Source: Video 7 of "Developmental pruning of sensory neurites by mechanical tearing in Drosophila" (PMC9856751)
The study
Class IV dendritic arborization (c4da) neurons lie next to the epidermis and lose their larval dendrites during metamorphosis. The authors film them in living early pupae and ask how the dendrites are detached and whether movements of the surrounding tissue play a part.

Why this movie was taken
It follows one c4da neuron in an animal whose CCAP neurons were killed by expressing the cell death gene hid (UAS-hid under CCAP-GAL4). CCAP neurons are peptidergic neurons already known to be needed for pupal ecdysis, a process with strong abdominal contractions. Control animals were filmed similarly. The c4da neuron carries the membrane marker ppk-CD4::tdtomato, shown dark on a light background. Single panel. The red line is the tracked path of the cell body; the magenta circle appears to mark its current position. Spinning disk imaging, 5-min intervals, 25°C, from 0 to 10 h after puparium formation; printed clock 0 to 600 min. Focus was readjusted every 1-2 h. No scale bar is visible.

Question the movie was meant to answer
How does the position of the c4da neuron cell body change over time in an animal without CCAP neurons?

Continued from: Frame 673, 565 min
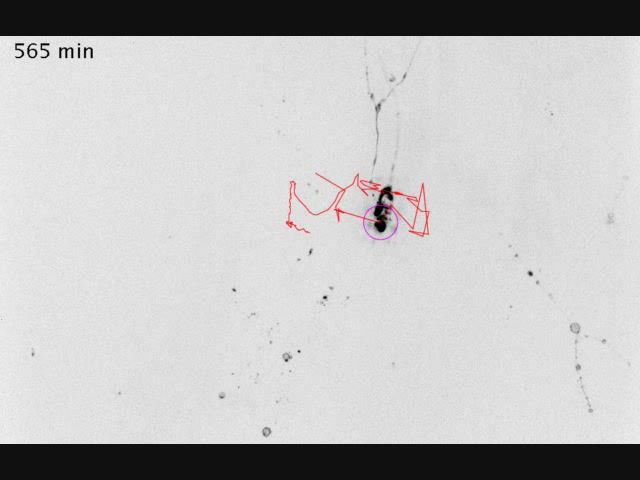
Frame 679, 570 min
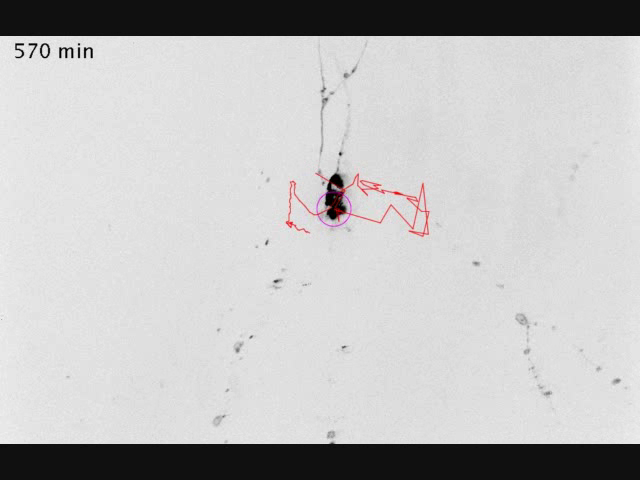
The body wall makes another large, nearly unidirectional sideways shift, carrying the class IV neuron more than twice as far as in the previous 5 min. The soma and the side-branch debris travel almost together, while the paired fork and the opposite branch move slightly further, so this is mainly sheet-like transport with mild tissue deformation. Vesicles on both degenerating branches look elongated, and one dense fragment is streaked or doubled. The tissue may have moved during acquisition, hinting at motion much faster than the 5-min sampling, though deformation or defocus could contribute. Muscle activity independent of CCAP neurons or a shift of the pupa remain possible causes.

The right paired shaft sharpens, with a dense bead near the soma, and now appears to reach it; the left still ends just short, beside small puncta, so severing there is plausible but unproven. Several small debris puncta are missing or fainter, but with the blurring this is not evidence of clearance. The soma's hooked loop looks more closed, probably through the same optical or positional change.

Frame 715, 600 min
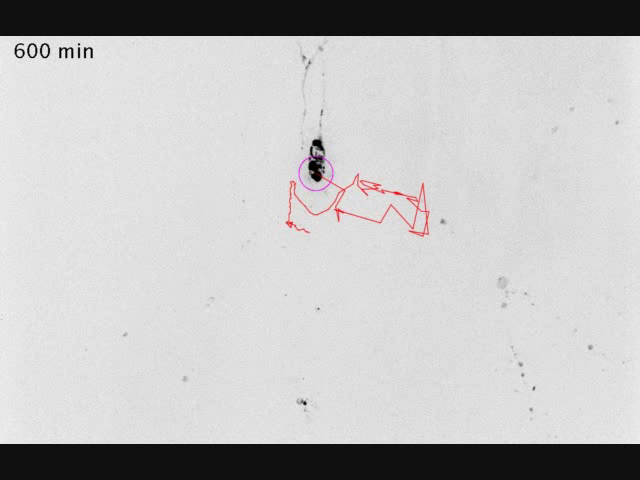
The body wall turns from near rest to rapid movement, strengthening the earlier suspicion of motion faster than the 5-min sampling. The neuron recoils a little by 575 min, barely moves to 580 min and dips away from the paired processes at 585 min, when soma, shafts and debris already look doubled. It then reverses. At 590 min a vesicle is smeared along the dendrite axis, and at 595 min the soma, shafts and debris appear as repeated, mostly sideways copies, so the tissue probably moved during acquisition. By 600 min the soma and the vesicles of the opposite branch have shifted by similar amounts since 580 min, mostly toward the paired processes, so this is largely sheet-like transport.

In other work, random muscle twitches begin about 3 h before pupal ecdysis, and both they and the first phase of ecdysis movements remain when CCAP neurons are silenced, while sustained swinging is lost (PMC8331185). Residual contractions of that kind are therefore a likely cause here, although muscle activity is not labelled and a shift of the whole pupa remains possible.

The paired processes survive this motion as thin, beaded shafts, with the left one's attachment still unclear and the right one possibly the axon. The opposite branch keeps its beads, while the other's debris largely fades abruptly, so depth change is likelier than clearance. Abrupt motion therefore dominates only late, well after pruning began.

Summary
A c4da neuron adheres to the epidermis, so body-wall movement carries it while an ecdysone-driven program, known from other work, dismantles its larval dendrites. The main dendrites were continuous at 0 min and still continuous at 110 min; earlier losses were focus effects. Proximal dendrites became uneven from about 145 min, and the middle primary thinned to a faint neck at 265-270 min. A gap was present there by 350 min, but a possible thread at 380 min left severing uncertain until the distal end began to withdraw at 405-415 min; its remnant lay about a fifth further from the soma by 440 min. The third, arching primary could no longer be traced beyond a stub at 380 min, so it may have separated around then, although focus could contribute. The forked primary became dotted from 425 min. Its arbor broke into vesicles and puncta by about 505 min, and the branch beyond the arching primary beaded from about 470 min. Two thin shafts on the other side of the soma remained at 600 min: a forked dendrite with uncertain attachment, and a straight process that may be the axon.

The body wall first crept, then deformed and reversed after about 310 min. It swung sideways from about 355-360 min and moved abruptly at 550-600 min. Debris uptake was never visible.

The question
The cell body drifts slowly toward the paired processes until about 300-310 min, turns back, then makes larger, mainly sideways back-and-forth excursions from about 355-360 min, reaching nearly a fifth of the image width. Rapid shifts follow at 550-560, 570 and 590-600 min. By 600 min almost all of the sideways displacement has been recovered, leaving the soma nearer the paired processes' side than at 0 min (compare 0, 350, 455 and 600 min). Dendrites or debris move with it, indicating passive transport.

The movie answers the descriptive question clearly in outline, but partly in detail: defocus, a tracking switch near 535 min and 5-min sampling limit the path. In the control filmed for the E74 comparison (Video 5), the soma also creeps at first and then drifts sideways, but from about 540 min its 5-min steps become much larger, up to about a third of the image width or more, against less than a tenth here. This is consistent with weaker late movement without CCAP neurons. It is only suggestive: one animal each, a different control genotype and marker, and no visible scale bar.

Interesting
1. One primary weakened by 270 min, before the large swings, and the left paired dendrite beaded on the shortening side by 350 min. Local breakdown may therefore not require strong pulling, though tension could speed the final separation. Moderately sure. Test with microtubule and epidermal junction markers, strain maps and laser cuts to measure tension.

2. The arbor of the forked primary broke up before the branch of the arching primary, although the arching primary may have lost its link to the soma earlier. Time of severing alone may therefore not set the order of fragmentation. Confident of the asynchrony, unsure of the severing order because of focus. Test with axon and microtubule markers, z-stacks and timed laser severing; an axon marker would also settle which surviving shaft is the axon.

3. Abrupt movement persisted late, with doubled, smeared or repeated images at 585-595 min. In other work, random twitches before ecdysis and the first phase of ecdysis movements remain when CCAP neurons are silenced, while sustained swinging is lost (PMC8331185); incomplete ablation or whole-pupa shifts could also explain it. Confident of the motion, not its source. Test with second-scale imaging, muscle calcium reporters, muscle silencing, fiducial marks and CCAP staining.

